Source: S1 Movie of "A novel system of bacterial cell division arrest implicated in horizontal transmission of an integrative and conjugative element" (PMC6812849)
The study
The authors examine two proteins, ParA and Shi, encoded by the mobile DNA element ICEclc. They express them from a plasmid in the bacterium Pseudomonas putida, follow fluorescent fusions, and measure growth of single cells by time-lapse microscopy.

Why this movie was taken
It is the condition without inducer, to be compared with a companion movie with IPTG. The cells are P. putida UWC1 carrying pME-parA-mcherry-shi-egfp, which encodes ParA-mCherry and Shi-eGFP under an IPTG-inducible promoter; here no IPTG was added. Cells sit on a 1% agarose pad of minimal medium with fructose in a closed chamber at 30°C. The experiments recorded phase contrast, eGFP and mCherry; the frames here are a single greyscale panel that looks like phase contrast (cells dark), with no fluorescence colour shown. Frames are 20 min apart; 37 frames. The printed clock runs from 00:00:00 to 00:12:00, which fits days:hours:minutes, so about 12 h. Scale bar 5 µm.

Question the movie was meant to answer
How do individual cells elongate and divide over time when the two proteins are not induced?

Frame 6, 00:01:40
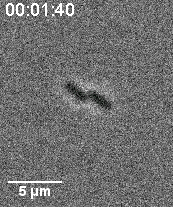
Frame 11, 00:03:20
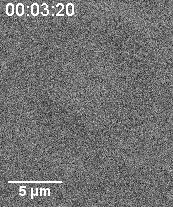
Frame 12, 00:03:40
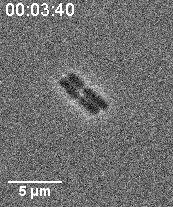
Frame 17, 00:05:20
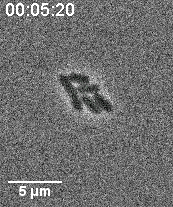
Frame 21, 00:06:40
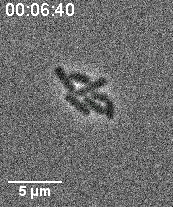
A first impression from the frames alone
Both non-growing cells seem to come from the middle of the founder and carry the poles made at its first division. Seen: after 01:40 the daughters' new poles slide past each other, and at 03:40 the rods lie flush and antiparallel. If the sliding simply continued while the cells were out of view, the short upper cell is the new-pole half of one daughter and the short lower-right cell is the new-pole half of the other. Both lines that keep growing then carry the founder's own old poles. Inference: this symmetric pattern is what one factor near the founder's midcell would give, such as a protein deposit, plasmid cluster, DNA damage or septation defect, shared out to both sides of the septum. Classic ageing at the old pole would predict the opposite. With only two cells, chance could produce it, and the notes did not trace the poles.

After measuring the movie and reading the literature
Two stalled bacteria likely share the founder's middle
In one colony of uninduced bacteria, two of the founder's four granddaughters nearly stopped growing, and both probably came from the middle of the founder, but their origin is hidden by an out-of-focus hour and chance alone could give the pattern.

What could not be tested comes first. The test that the claim needs, following pole ages without a break, is impossible in this movie: frames 9-11 are blank just when the second divisions happen. Testing many uninduced lineages is also impossible, because only one uninduced movie is supplied. The cause therefore stays open.

What is seen: in this one colony, 2 of 4 granddaughters hardly grew. Over frames 12-24 they lengthened by about 0.0025 um/min, while six growing relatives managed 0.0085-0.0153. Neither was seen to divide by the end. They were slow rather than fully stopped: the upper one gained 29% before levelling off. The lower-right one briefly fits longer in frames 21-23, where it touches a neighbour.

What is inferred: both came from the founder's middle. Before the gap the daughters' new poles slide past each other, overlap rising from 2.6 to 16.4 px. After it, the four cells form two collinear rows on nearly the same axis. The IPTG movie, which has no gap, shows that sliding lead to the same layout. I put the mapping at about 85%. Row and column pairings both require plausible growth, so length does not settle it.

Is the pattern more than chance? Two slow cells among four are both new-pole cells 1 time in 6, or 1 in 4 if one falls in each daughter. New-pole sisters in the next generation grow at least as fast as old-pole sisters (2 pairs), and 0 of 2 inner granddaughters in the IPTG movie is slow.

The movie carries a faint green overlay. Inner halves of the daughters are greener in 8 of 8 comparisons, but every bootstrap interval overlaps a blurred uniform null, and the founder has no midcell peak at frames 3-4. The lower-right slow cell is greener than the grower average and brightens late; the upper one only slightly so, and one grower is greener than both at frame 23. Leak, lack of dilution and autofluorescence are not separated.

Fig 6A of the paper plots unexplained uninduced cells with near-zero elongation. Fig 4E excludes undivided cells, S4 shows uninduced doubling times up to 340 min, and S3 shows the same data gap in 3 of 3 uninduced colonies. None of the figures opened plots pole age. The nearest paper opened, PMC6122811, already reports lineage-clustered arrest in E. coli. What is left is one inferred mirror pair. The authors' five uninduced colonies could test it.

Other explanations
1. Shared factor near founder midcell, split by the first septum (about 10%). For: symmetry; inner halves greener than outer in 8 of 8 half-cell comparisons (2 cells, 4 frames, not independent; ratios 1.14-1.57), and 7 of 8 exceed every null in which evenly spread green is blurred (1.02-1.27). Against: the bootstrap intervals overlap the null in all 8, F2 at frame 7 (1.14) is below the wider-blur null, and the founder shows no midcell peak in frames 3-4 (at frame 4 its middle is a local low, 2.6-2.8 against 3.4-3.7 beside it). No nucleoid or aggregate marker.
2. Leaky Shi-eGFP/ParA-mCherry expression, similar among relatives (about 13%). For: N2 greener and rising to about 5 units. Against: N1 only slightly greener and below the grower mean in 1 of 13 frames; grower B1b outranks N2 at frame 23; no red excess; slow growth precedes most of the rise; poor dilution or autofluorescence gives the same sign; the display is compressed.
3. Wrong mapping through the gap, left and right pairs being sisters (about 15%). For: 3 blank frames. Against: collinear rows and the uninterrupted S2 sliding into the same layout.
4. Unequal division (about 10%, not exclusive). For: N1 17.9 against sister B 28.7 px. Against: N2 22.7 against A 23.8 px; births unseen.
5. Old-pole ageing (below 3%): opposite direction if the mapping holds, although old-pole A1 is the slowest grower.

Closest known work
Nearest paper opened: PMC6122811 (passages): related E. coli cells become growth-arrested in clusters near a toxicity threshold. Same: arrest is lineage-dependent. Differs: imposed toxicity, and no new-pole or septum-symmetric rule in the passages read. PMC11963536 (passages): old daughters grow slower and are predicted to arrest under stress; no arrest in 11,496 unstressed E. coli. Same: pole-linked arrest. Differs: opposite pole. PMC5478097 (passages): fission-yeast aggregates can pass to new-pole cells without slowing them. PMC9286271 (keyword passages): ICEclc-active subpopulation in Pseudomonas; nothing on poles in what was returned. Abstracts only: PMC11578582, PMC6792439, PMC4694651 (old-pole ageing), PMC9632896 (Tn916 arrests hosts). Left as new: one inferred mirror pair of slow new-pole granddaughters; no hit in my searches described it, but one pair is not a rule.

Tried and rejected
Green overlay as proof of a midcell deposit: not separated from a blurred uniform null, and no midcell peak in frames 3-4. General new-pole handicap: not supported by 2 sister pairs here and 2 inner granddaughters in S2. Column pairing: disfavoured by geometry, not excluded by lengths. Strictly zero growth: rejected, both cells have slow positive rates over frames 12-24, N2's inflated by the frames 21-23 fits. Half-depth lengths in late frames were unreliable in the crowd (22 px for a cell fitted at 37 px) and were not used.

